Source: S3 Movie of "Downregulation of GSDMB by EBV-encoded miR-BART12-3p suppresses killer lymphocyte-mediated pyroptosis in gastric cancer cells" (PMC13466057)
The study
The authors co-culture human gastric cancer cell lines, with or without Epstein-Barr virus (EBV), with killer lymphocytes, and compare by live imaging and biochemical assays whether and how the cancer cells die.

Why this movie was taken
It shows KATO3, an EBV-negative human gastric cancer line, not otherwise treated, with NK cells (NK-92MI line; methods give 4 NK cells per cancer cell). It is a second EBV-negative line beside AGS; a companion movie shows the EBV-positive line SNU719. KATO3 cells were pre-loaded with calcein-AM (green), a dye that fills the cytoplasm of living cells and is held in by an intact membrane. NK cells were not dyed and appear only in the grey transmitted-light image. Single panel, green over grey. Yellow-green arrows and text mark some KATO3 cells; white text marks an NK cell. Methods give one image every 5 min; the printed clock runs from 0 to about 2 h 45 min. The file has many repeated frames. Scale bar 25 µm.

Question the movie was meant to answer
What happens to the shape and green signal of KATO3 cells in the presence of NK cells, and when?

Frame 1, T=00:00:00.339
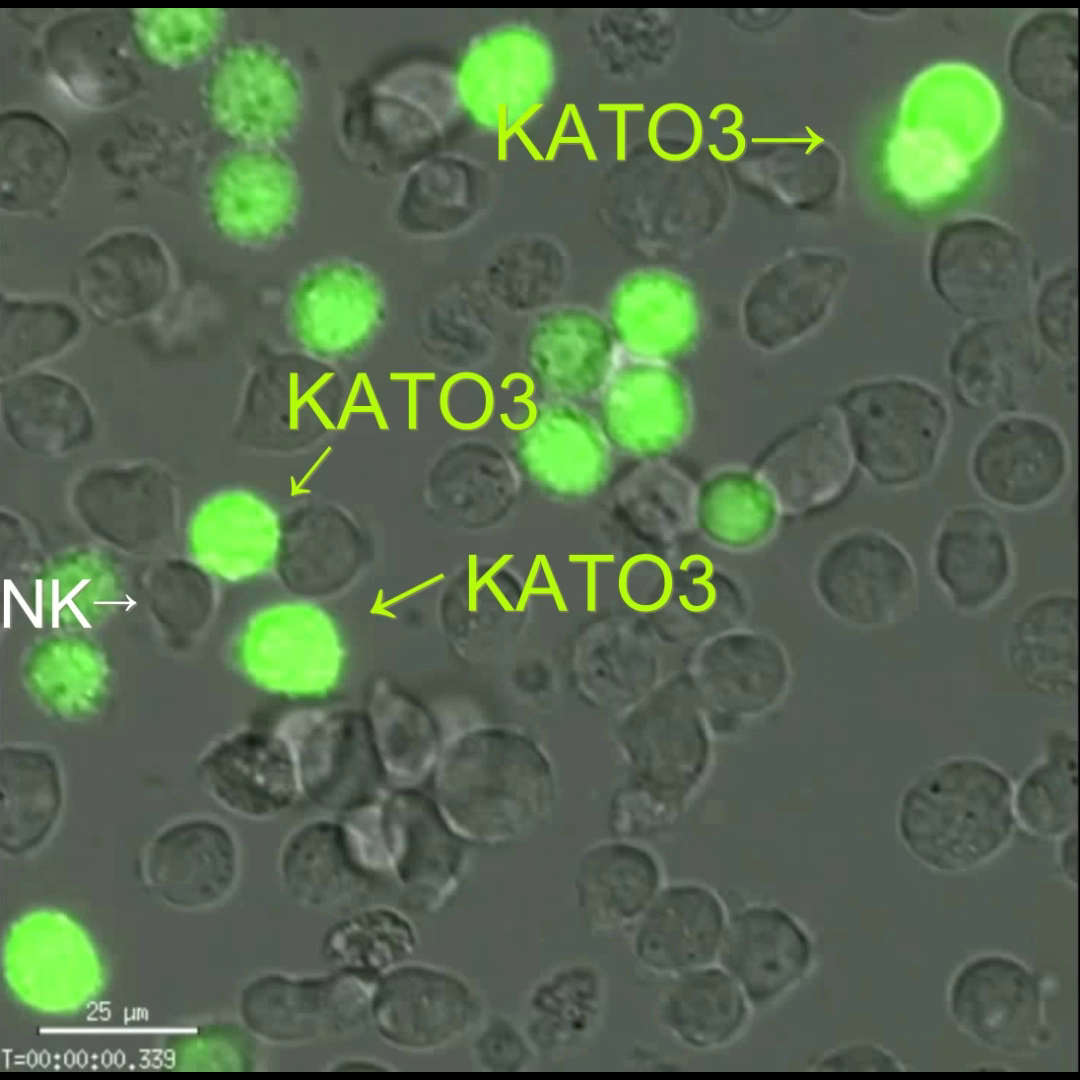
KATO3 gastric cancer cells share the dish with NK-92MI cells, an IL-2-producing killer line that needs no prior sensitisation. In other work, NK cells form a tight synapse with a target and release perforin, which makes membrane pores, and granzymes, which enter and trigger caspases; death ligands can contribute. The target may then shrink and bleb with its membrane sealed, or swell and rupture. Calcein helps separate these: a sealed cell keeps it, whereas a permeabilised cell loses it within minutes. The movie asks which course KATO3 takes without EBV.

At the start, most calcein-loaded KATO3 cells are rounded, about 13–16 µm across, and retain dye, so their membranes are largely intact. Undyed cells, presumably mostly NK cells, outnumber them, and one already abuts an arrowed KATO3 cell; contact alone does not show that a killing synapse has formed. The population is not uniform: some KATO3 cells are smooth and bright, others dimmer with a knobbly surface, which could mean early blebbing, normal surface projections, uneven loading or a different focal depth. The arrowed pair of joined bright bodies may be two cells or one cell with a large bleb. A few granular undyed cells are probably already dead, of unknown type.

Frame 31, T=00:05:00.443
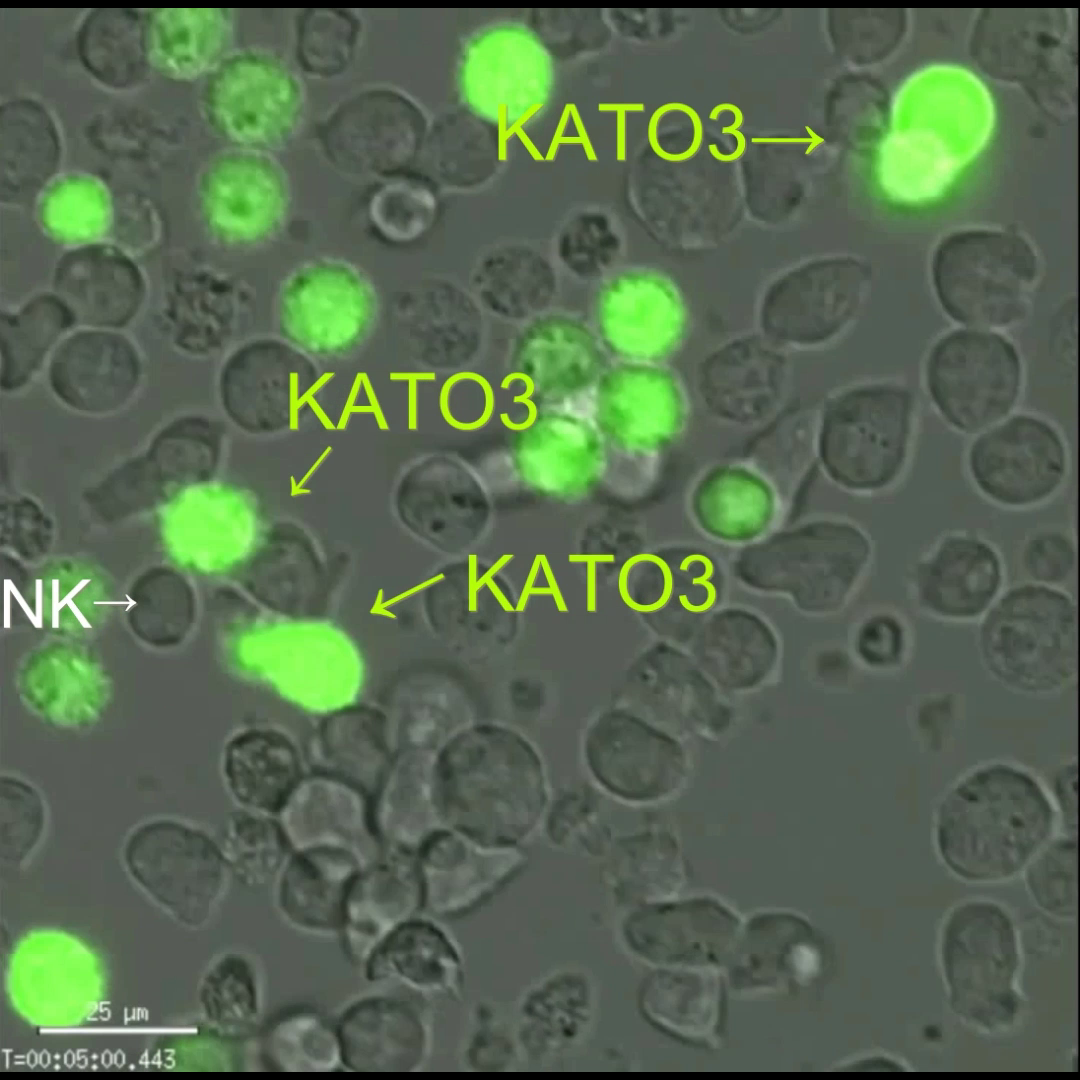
The undyed cells, presumably mostly NK cells, are actively searching. Within five minutes many have moved or switched between rounded and elongated shapes, as crawling lymphocytes do by remodelling actin. The upper of the two neighbouring arrowed KATO3 cells now has an elongated undyed cell against one side and still has another against the opposite side, and its smooth outline has become rough.

The lower arrowed KATO3 cell has gone from rounded to pear-shaped, with a blunt extension toward nearby undyed cells. This could be an early bleb, where actomyosin contraction pushes cytoplasm out past weakened cortex, but tugging by a neighbour or the cell's own movement would look similar. Both cells remain brightly calcein-loaded, so their shape has changed without detectable membrane rupture. The arrowed joined pair keeps its form and dye, although an undyed cell now lies beside it.

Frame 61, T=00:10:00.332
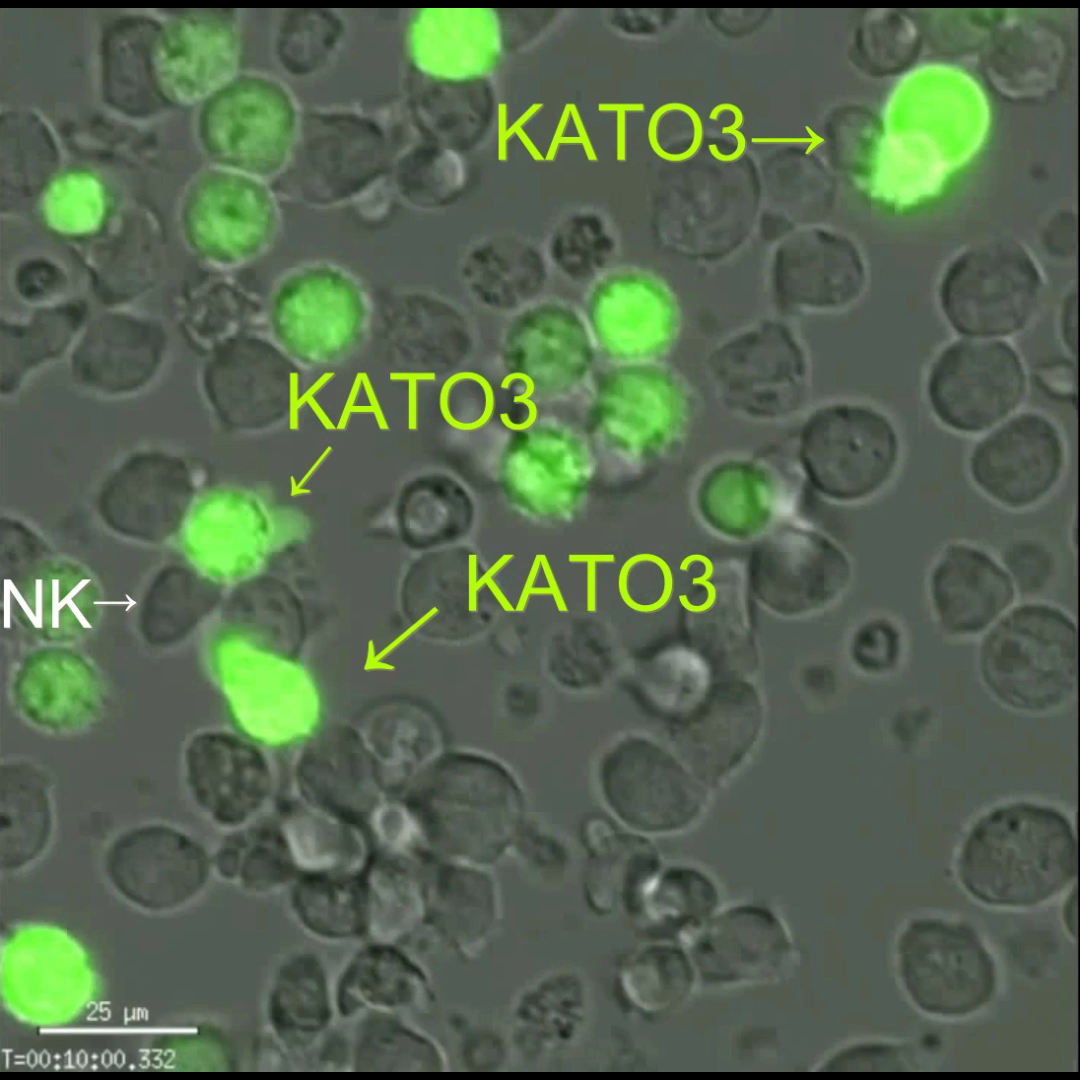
The arrowed KATO3 cells are changing surface shape while keeping their membranes sealed. The upper one has pushed out a faint, calcein-containing projection on the side away from the now-rounded undyed cell at its flank. Its dimness suggests a thin layer of cytoplasm, so this is probably a bleb or flat protrusion still continuous with the cell; a slow leak would more likely spread and vanish, and the cell body remains bright.

The lower cell has shifted about 7 µm and turned, so its blunt extension now meets the undyed cell lying between the two KATO3 cells. Persistence across two time points fits a sustained protrusion or tethering to that neighbour better than a brief bleb that retracts, though five-minute sampling could miss cycling.

In the joined pair, the smaller body has become knobbly beside its undyed neighbour while its partner stays smooth. Some clustered KATO3 cells also look rougher or dimmer, but focus could contribute. Early apoptotic blebbing is possible, not established.

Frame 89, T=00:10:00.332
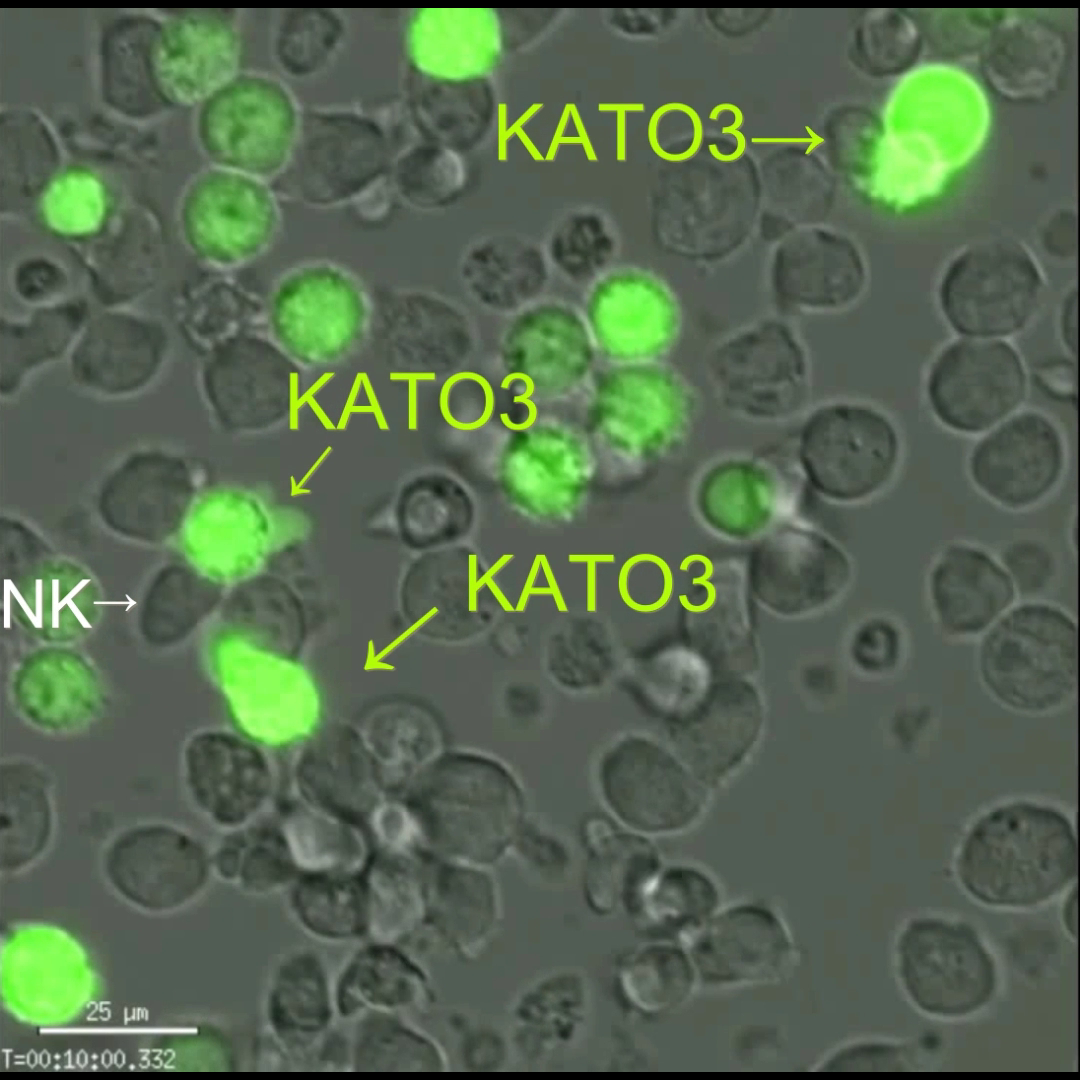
No biological time has passed: the clock still reads 10 min and the same image is being held, so the KATO3 and NK cells have not had a chance to change. The unchanged calcein and the still-present projections therefore add no evidence that membranes stay sealed or that the protrusions are long-lived.

The held view does refine one reading. In the upper arrowed KATO3 cell, a scalloped dark edge separates the bright body from its dim projection. The projection clearly contains calcein, but its continuity with the cytoplasm is less certain than I suggested: it could be a bleb joined by a narrow neck, a thin sheet at another depth, or a pinched-off fragment. The next new time point should help, because a connected bleb may retract or refill, whereas a ruptured cell should lose dye from its body.

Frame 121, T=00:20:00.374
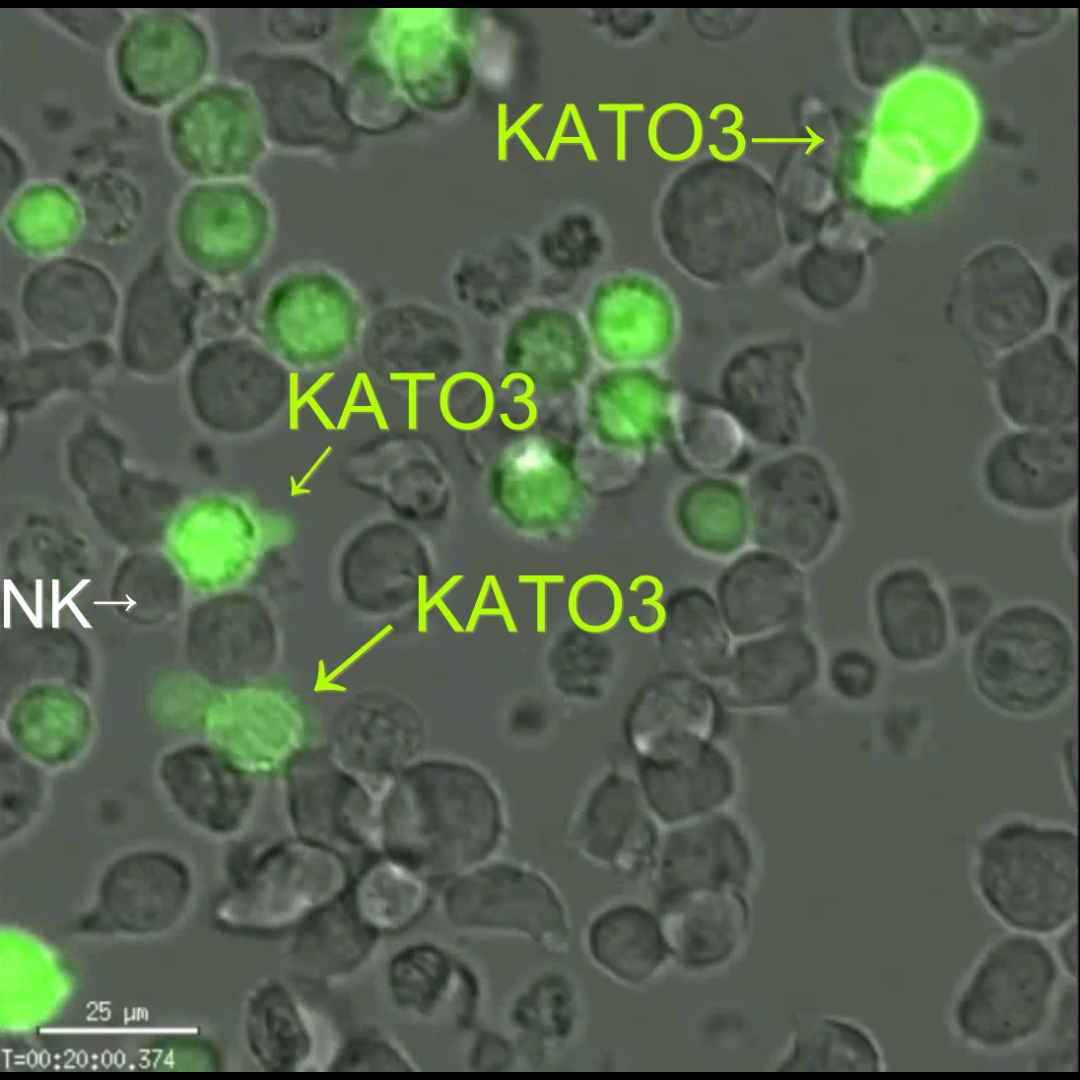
The lower arrowed KATO3 cell is now losing its membrane barrier, the first clear sign of lytic injury among the arrowed cells. By 15 min its blunt extension had become a pale, rounded lobe about 9 µm across, while the body stayed bright and turned knobbly. By 20 min body and lobe have both dimmed sharply. Most unarrowed KATO3 cells have also faded since the start, which fits bleaching or slow calcein export, but by only about a tenth or less in these five minutes. This cell's steeper drop therefore points to dye escaping through a permeabilised membrane, though some remains. The ballooned lobe favours a bleb over my earlier tethering idea.

Shape change thus came before leakage, and the body has not obviously shrunk. An undyed cell, probably NK, touches this cell, consistent with perforin and granzyme attack. In other work, NK granzyme A can cleave gasdermin B inside cancer cells and cause pyroptosis [PMC10154425], but these images cannot separate that from direct pore damage, another gasdermin, MLKL, or apoptosis turning necrotic.

The upper KATO3 cell keeps both its dye and its dim projection, and the joined pair also stays bright: dying is not synchronous.

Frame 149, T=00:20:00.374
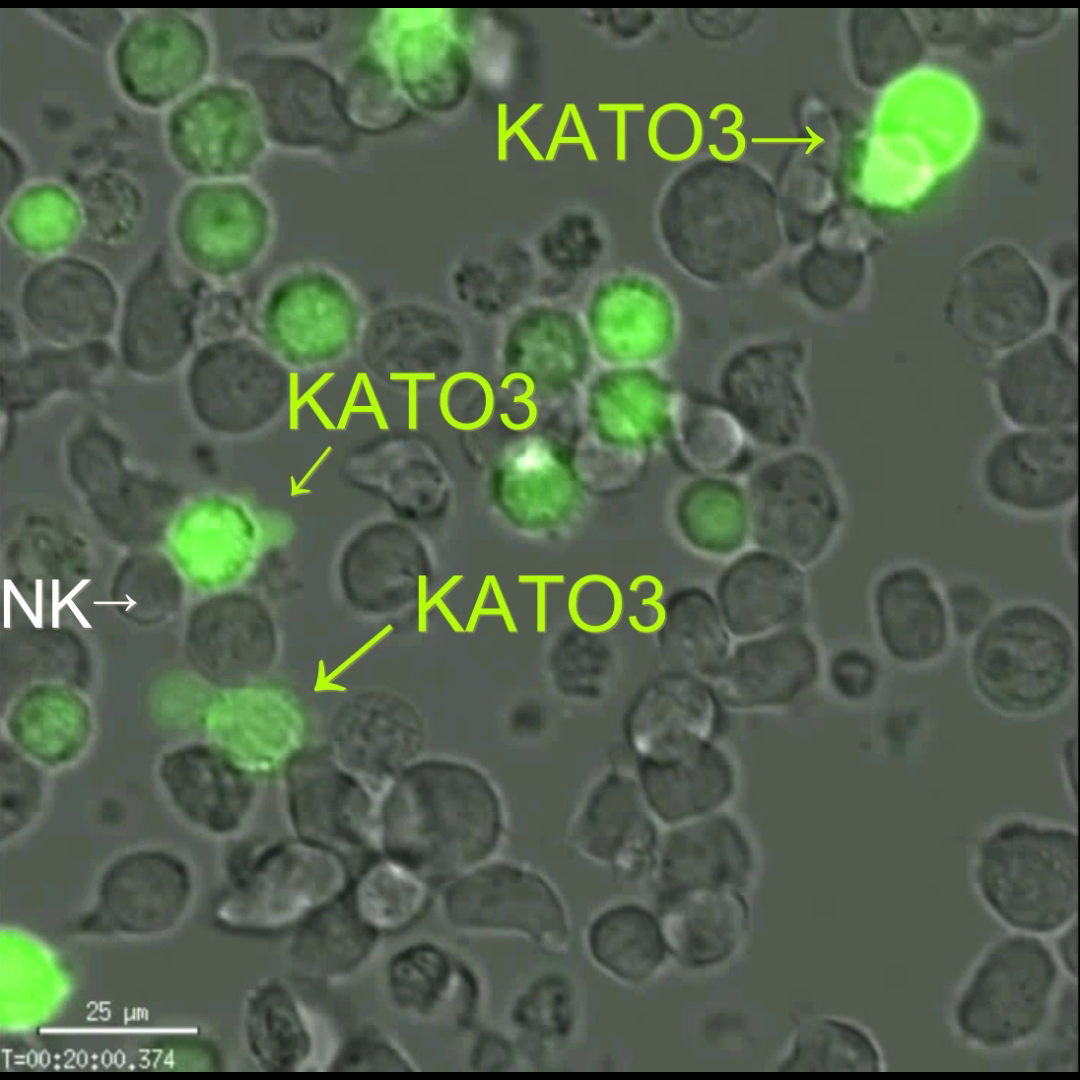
The clock still reads 20 min and the same image is being held, so the KATO3 and NK cells have had no further time to act. The lower arrowed KATO3 cell's unchanged residual calcein therefore does not mean that its leak has stopped or its membrane has resealed. Only the next time point can show whether it empties completely, as expected if the pores stay open, or holds a dim plateau, as expected after partial repair.

The held view does bear on the upper arrowed KATO3 cell. Its dim projection now tapers into the bright body without an obvious dark gap, which makes a connected bleb or thin protrusion more likely than the pinched-off fragment I considered at 10 min. The labelled NK cell abuts this KATO3 cell, on the side away from the projection. The KATO3 cell could be following its lower neighbour's course with a delay, but it has not yet visibly lost dye from its body.

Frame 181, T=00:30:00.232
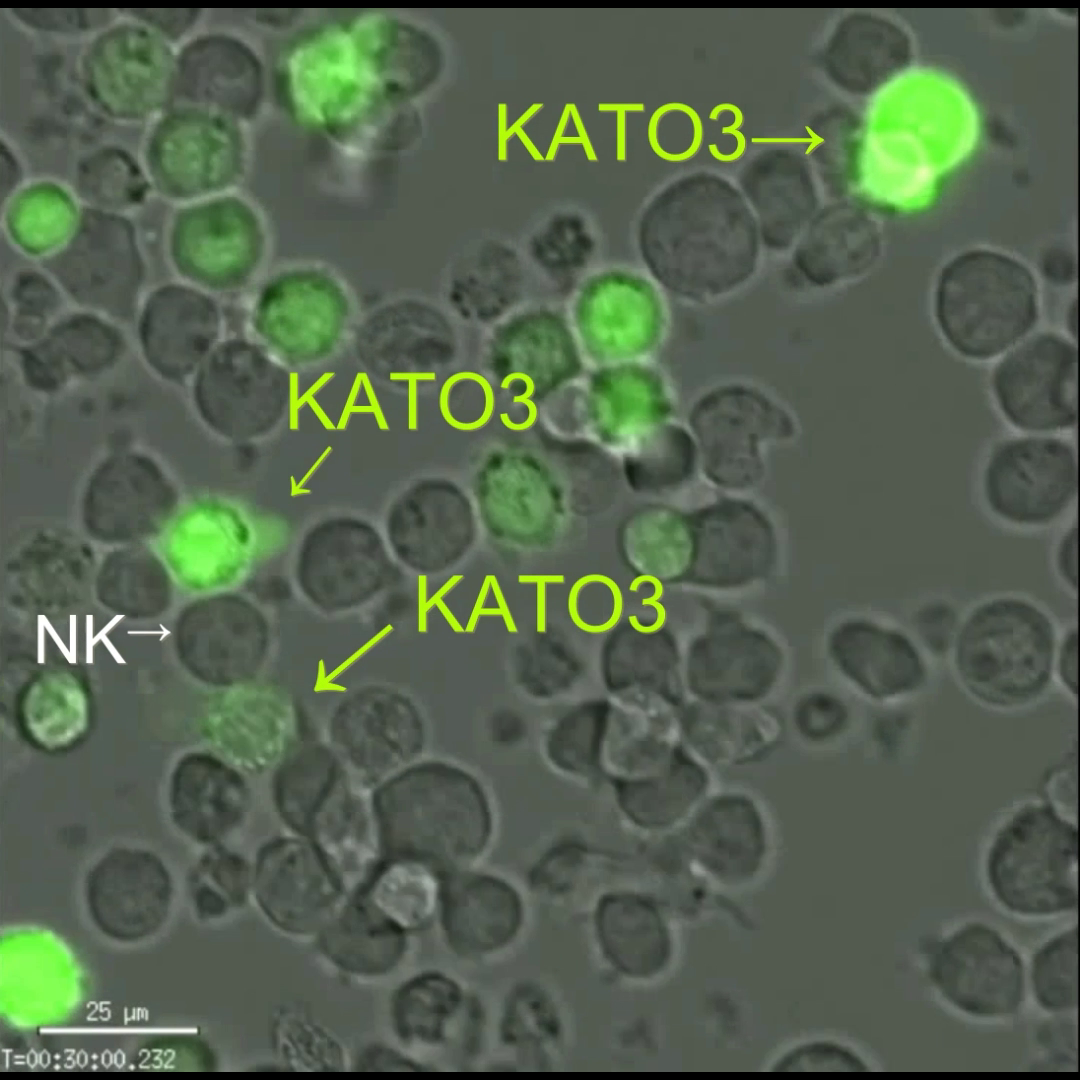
The lower arrowed KATO3 cell keeps losing calcein, and its lobe is emptying without collapsing. The lobe faded by 25 min, yet at 30 min it is still there as a faint, smooth-edged disc about 10 µm across, at least as wide as when it held dye. The body is now a grainy ghost about 14 µm across that has neither shrunk nor broken up. An emptied membrane balloon on a full-sized body fits lytic permeabilisation better than classical apoptotic condensation. The loss over at least ten minutes suggests limited pores or partial repair rather than one large tear. The grainy remnant is probably dye held in organelles, which in other cells stay inside pyroptotic corpses while soluble proteins leave [PMC10611922].

The authors' label now marks the cell between the two arrowed KATO3 cells as NK, supporting my earlier guess. It stays pressed against the leaking cell. The upper KATO3 cell keeps its tapered projection and bright, notched body.

An unarrowed KATO3 cell in the central cluster has also dimmed and roughened without shrinking, so injury may be spreading. Another, near the left edge, looks smaller with a dark rim, possibly condensing or out of focus.

